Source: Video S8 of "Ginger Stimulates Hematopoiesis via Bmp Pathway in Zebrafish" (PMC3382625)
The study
The authors treat living zebrafish embryos with ginger extract or its purified compounds and test what these do to blood formation, both in normal embryos and in a chemically induced hemolytic anemia model. Circulating red blood cells are counted from short fluorescence videos of the tail.

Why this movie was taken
It documents an embryo of the anemia model at 3 days post-fertilization, for comparison with a normal embryo of the same age (Video S7). This Tg(gata1:dsRed) embryo was exposed to phenylhydrazine (0.5 µg/ml) from 33 to 48 hours post-fertilization, then washed extensively; no ginger is mentioned. dsRed under the gata1 promoter marks erythroid cells, shown here as white on black. Single panel, fluorescence only, tail region including the caudal artery; no structure is labelled in the frames. 100 frames, 40 frames/s, 2.5 s. No scale bar or clock; for its cell-count videos the paper gives a field of 327 x 246 µm, probably the same here.

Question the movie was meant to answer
After phenylhydrazine treatment, where is the erythroid fluorescence in this part of the tail, and does any of it move during the recording?

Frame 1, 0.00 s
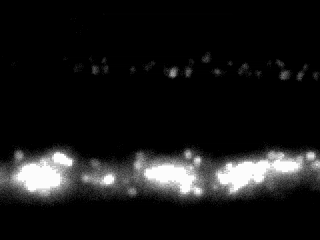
The system is the blood circuit of a 3-day zebrafish tail. Normally the heart drives erythrocytes tailward through the caudal artery, and they return through the caudal vein, whose plexus at this age houses the caudal hematopoietic tissue, where blood progenitors lodge and produce new blood cells (PMC9977867). Phenylhydrazine oxidizes hemoglobin, so damaged red cells lyse or are cleared. About a day after washout, the movie asks where gata1:dsRed erythroid cells remain and whether any still circulate.

In this embryo, dsRed is concentrated in one band, where erythroid cells form dense, saturated clusters about 45 µm or more long (if the paper's field size applies), with single round cells at their edges. This band is probably the ventral venous and hematopoietic region. The clusters could be progenitors or new erythroid cells in their niche, or damaged erythrocytes that have stalled and aggregated; dsRed alone cannot separate these.

Roughly 100 µm dorsal lies a row of much weaker small spots. The normal embryo of the same age (Video S7) has the same kind of row, fixed in place and crossed by intersegmental vessels, so these are probably not blood cells or a result of the drug; weak reporter expression in spinal cord cells is a guess that fits their level. In the companion embryos the artery runs about 80 to 90 µm ventral to that row, which here is the dorsal edge of the band. No stream of labelled cells fills a channel there, as it does in the normal embryo. That fits anemia, but one frame cannot establish flow.

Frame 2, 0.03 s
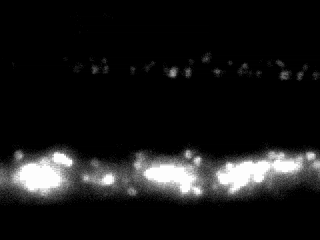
The erythroid cells in the ventral band stayed where they were over these 25 ms: each cluster and each round cell at its edge, including the dorsal pair beside the central cluster, keeps its position, and the small changes in outline are no larger than frame-to-frame flicker. The weak dorsal spots also hold still.

The interval tests only fast flow. Peak arterial speeds of more than 1 mm/s have been reported at 3 days (PMC9251365), and at that speed a cell would shift by several diameters between frames. In the normal embryo of this study (Video S7), however, arterial cells move at only about 30 to 140 µm/s, or 1 to 4 µm per frame, and cells along the ventral venous edge at about 18 µm/s, less than 0.5 µm per frame. Labelled cells here are therefore not in a fast stream, but slow venous creep could not yet be seen. A beat lasts about 0.5 s in that normal embryo, so this pair of frames could also fall in the slow phase. Stillness alone does not separate niche-resident progenitors from trapped, damaged erythrocytes.

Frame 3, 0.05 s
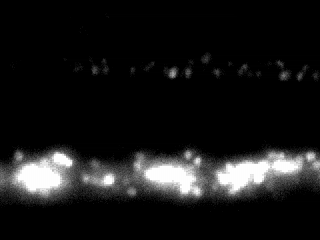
Almost every erythroid cell is still not moving: 50 ms into the recording, the ventral clusters, the dorsal pair of round cells beside the central one and the weak dorsal spots hold their positions, with only flicker-sized changes in outline. The round cell at the ventral corner of the central cluster may have shifted by about half a micrometre toward that cluster, too little to call yet. No labelled cell has entered the gap of roughly 20 µm between the central cluster and its neighbour. The faint haze there is probably out-of-focus light from the clusters.

The cells at the cluster edges are the ones to watch, because loosely held erythrocytes should be the first to be nudged by passing plasma. The firm position of the dorsal pair fits cells that are attached, wedged in place or outside the flowing lumen, but 50 ms is only about a tenth of the beat seen in the normal embryo, and slow venous creep would move a cell by only about 1 µm in this time.

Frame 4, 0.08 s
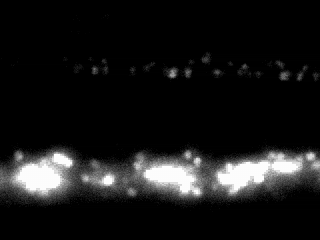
One erythroid cell may be starting to creep while the rest stay in place. The round cell at the ventral corner of the central cluster is now about 1 µm closer to that cluster than at the start; the shift is small, but it has grown in the same direction and exceeds the scatter of the held cells. It averages about 13 µm/s, close to the slow venous movement along the ventral edge in the normal embryo (Video S7).

The most useful held cells are the few single ones between the first and central clusters. The bright round cell there and its dimmer neighbours have no dense cluster to hold them, yet they stay within a fraction of a micrometre. Clumping with other labelled cells therefore cannot be the only thing keeping erythroid cells still. They probably adhere to the vessel wall or niche, sit outside the lumen, or lie where plasma is barely moving. The weak haze beside the bright cell does not travel as a passing cell would. The dorsal spots also hold still. Most of a cardiac cycle is still unsampled.

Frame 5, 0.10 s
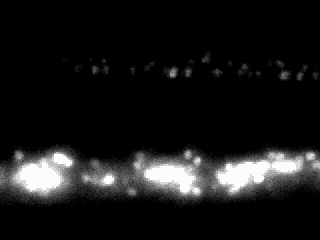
The corner cell of the central cluster continues to creep toward the cluster: it has now covered about 1.3 µm in 100 ms, roughly 13 µm/s, while the clusters, the single cells between them, the pair of dimmer cells on the cluster nearest the far end and the weak dorsal spots all keep their places within flicker. This pace is far too fast for a crawling cell, so the corner cell is probably being carried or rolled by slowly moving plasma.

For the other cells, stillness over 100 ms excludes drift faster than about 10 µm/s. That is slower than the roughly 18 µm/s seen along the ventral venous edge of the normal embryo (Video S7), so these cells are probably lodged or stalled rather than drifting with the blood. This covers only about a fifth of the beat seen in that embryo, so a brief pulse could still come, and the limit does not tell whether unlabelled plasma is flowing past them.

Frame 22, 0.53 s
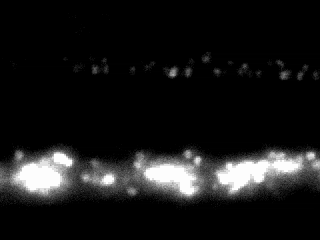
One erythroid cell is clearly on the move. The round cell at the ventral corner of the central cluster has travelled about 8 µm, roughly a cell diameter, since 0.10 s, at about 19 µm/s, and it now overlaps the bright ventral lobe of that cluster. It moved steadily in one direction and slowed as it met the lobe. Blood cells and macrophages crawl far more slowly than this, so the movement was probably passive: a loosely held cell carried by weak plasma flow along the ventral edge, where the caudal vein probably runs. Its neighbours stay put, which excludes movement of the whole tissue. Whether it touches the lobe or passes at another depth cannot be told from this view.

A much dimmer patch remains where the cell had been. The other clusters, the dorsal pair on this cluster and the weak dorsal spots keep their places after about one beat of the kind seen in the normal embryo, so most labelled cells do look lodged or stalled. No labelled cell streams past at any moment in the interval.

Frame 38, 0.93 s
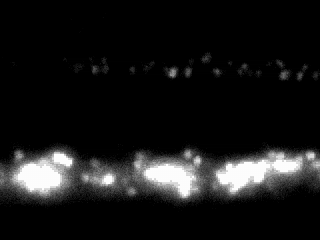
The moving erythroid cell is passing across the ventral lobe of the central cluster, while almost every other labelled cell stays lodged. It has advanced another 4 to 5 µm, at about 11 µm/s, half its earlier pace, and its outline bulges slightly farther ventrally, so it is probably sliding around the lobe's ventral side. The lobe looks narrower because the cell now lies over it instead of beside it; the lobe itself did not need to move. A dim round cell stands out where the moving cell had been and stays there, so it was probably uncovered.

Slowing where it meets other cells suggests friction or brief adhesion, although a narrower path or slower plasma beside the lobe would do the same.

The dorsal pair on the same cluster, the neighbouring clusters and the weak dorsal spots keep their places after nearly two beats of the kind seen in the normal embryo. Flow through this band therefore does not carry most labelled cells away, and none streams past.

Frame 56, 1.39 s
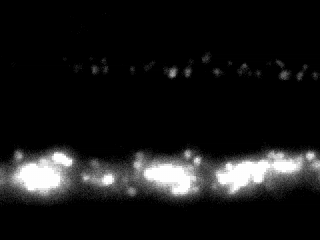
The moving erythroid cell is coming out from the far side of the ventral lobe. It has travelled about 9 to 10 µm since 0.93 s, toward the first cluster, and has regained a pace of about 21 µm/s; its leading half now projects from the lobe as a hook. The lobe that it crossed keeps its place, so this is one cell passing by rather than the cluster edge creeping as a whole. A hand-over, in which the arriving cell pushes another out, is less likely because the bright ridge crosses the lobe without a break.

The speed is too fast for crawling and close to the roughly 18 µm/s of cells along the ventral venous edge in the normal embryo (Video S7), so slow venous plasma flow, with the cell rolling or sliding along a wall or over its neighbours, is the simplest explanation.

The next cluster, the dorsal pair, the single cells between clusters and the weak dorsal spots stay put, so most labelled cells remain lodged, and none is seen streaming past.

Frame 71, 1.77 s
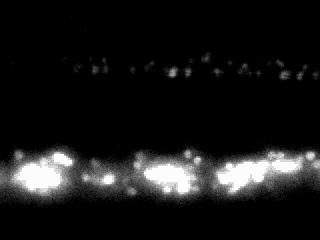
The travelling erythroid cell has cleared the ventral lobe of the central cluster. It is now a distinct round cell, separated by a dimmer gap from the lobe, which stays behind. Over 0.38 s it advanced about 9 µm, roughly a cell diameter, at about 24 µm/s, toward the first cluster. Its path runs without a break back to the corner cell of the first frames, so most simply one cell has crossed the whole ventral side of the cluster edge, about 32 µm in 1.77 s.

Slow directed plasma flow along this ventral edge is the best explanation, with the cell rolling or sliding against the wall or its neighbours. The direction could be venous return: in the companion videos of this study, cells along the ventral edge move this way while arterial cells move the opposite way, but the frames here do not show which end is the head, so this assumes the same mounting. The dorsal pair, the other single cells, the main clusters and the weak dorsal spots keep their places, so most labelled cells remain lodged.

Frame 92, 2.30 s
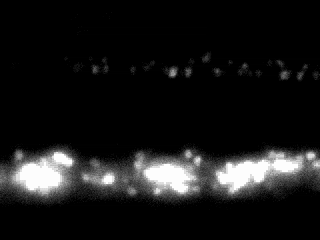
The travelling erythroid cell keeps going along the ventral edge of the central cluster toward the first cluster, and a second cell has started to follow. The first moved about 10 µm in 0.53 s, roughly 19 µm/s, with a wide dim gap behind it. Its advance is smooth in every frame, whereas arterial cells in the normal embryo swing about fourfold in speed within each beat. Steady movement suits damped venous flow, with the cell probably rolling or sliding along a wall, rather than random nudges.

From about 1.85 s, the bright part of the lobe left behind shifts the same way, by about 8 µm at 2.30 s. Both its front and its trailing edge advance, so this is probably another erythroid cell coming loose rather than a change in brightness. A dim round cell about 25 µm ahead of the first on the same edge has not moved, so it is probably attached or lies at another depth. The dorsal pair, the main clusters and the weak dorsal spots stay put. Most labelled cells therefore remain lodged, and only a few are visibly carried, slowly.

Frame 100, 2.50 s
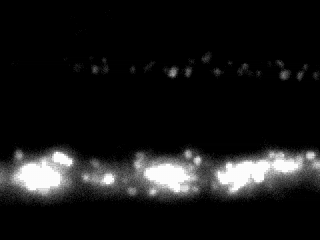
The first travelling erythroid cell keeps moving along the ventral edge of the central cluster, about 4 µm closer to the first cluster in 0.20 s, or roughly 20 µm/s. It advances in small steps with no jump or reversal beyond measurement scatter, as it did over the previous half second, which favours slow, continuous carriage over strongly pulsed transport.

The second cell follows more slowly: the brightest part of the lobe has shifted another 2 to 3 µm the same way, and a dimmer round cell now stands out at the old tip. That cell stays in place as it emerges, so it was probably uncovered, although a cell moving out of focus could look similar.

The dim cell ahead, the dorsal pair, the main clusters and the weak dorsal spots hold still. Over 2.5 s, therefore, most labelled erythroid cells stayed lodged, and movement was confined to the ventral edge of one cluster, where one cell passed along about 47 µm and a second began to follow. Slow venous flow is the simplest cause of the movement; retention in the niche or damage-induced stickiness could hold the rest, and the movie cannot separate them.

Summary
In a zebrafish tail, the heart drives red cells out along the caudal artery and back through the caudal vein, whose plexus also houses developing blood cells. Phenylhydrazine oxidizes hemoglobin and destroys red cells. Here most gata1:dsRed cells formed dense clusters in a probable ventral venous and hematopoietic band and kept their places for 2.5 s, about five beats of the kind seen in the normal embryo.

The exception was the ventral edge of the central cluster. Most simply, one round cell travelled along it throughout the recording, about 47 µm at an average of 19 µm/s. It started beside the ventral corner, overlapped the bright lobe by 0.53 s, slowed to about 11 µm/s while passing it, emerged at about 1.4 s, stood alone by 1.77 s and was still moving at 2.50 s. From about 1.85 s a second cell came loose from the lobe and shifted about 10 µm the same way. Weak venous plasma flow probably carried both.

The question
Erythroid fluorescence lies mainly in the ventral clusters and nearby single cells; a weak, fixed row about 100 µm dorsal is probably not blood, since the normal embryo has it too. Most of the fluorescence stays put, as 0.00 and 2.50 s show together. Two cells at one edge move, clearest at 1.77 and 2.50 s. No other labelled cell passes in any of the 100 frames outside the saturated clusters, and the dorsal edge of the band, where the artery probably runs, shows no stream. In the normal embryo (Video S7), labelled cells fill that artery and move at about 30 to 140 µm/s.

The movie answers location and movement clearly for this embryo. It answers the cause only partly. Loss of circulating cells fits the empty artery, but arterial flow itself cannot be judged without labelled cells. The moving cell's speed is not evidence of disease, because cells along the ventral venous edge of the normal embryo also move at about 18 µm/s. The artery is unlabelled, plasma is invisible, and saturation hides movement inside clusters.

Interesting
1. The travelling cell moves slowly and without a strong pulse, while a dim cell ahead on the same edge stays still. Its pace matches the normal embryo's venous edge, so slow flow in an open vein fits best; its slowing beside the lobe hints at friction or brief adhesion. I am fairly sure of the movement, unsure of the cause. Injecting fluorescent dextran and microbeads, while recording heartbeat, would separate slow flow from sticky cells.

2. Single cells outside the clusters also stay in place, so clumping alone does not explain their retention. They could be new erythroid cells in the niche, or damaged cells held by endothelium or macrophages; in adult zebrafish, phenylhydrazine leads to red cells being engulfed in kidney and spleen (PMC6171960). My confidence is moderate. Vessel and macrophage reporters, hemoglobin staining and phosphatidylserine labelling, followed over hours, would help identify them.

3. The dorsal row is weak, spotty and motionless, and a similar row appears in the normal embryo, so the drug did not cause it. It may be reporter expression in spinal cord cells, which could inflate blood-cell counts that do not require movement. I am fairly sure that it is not circulating blood, unsure which cells it marks. A neuronal reporter and a vessel reporter would test this.

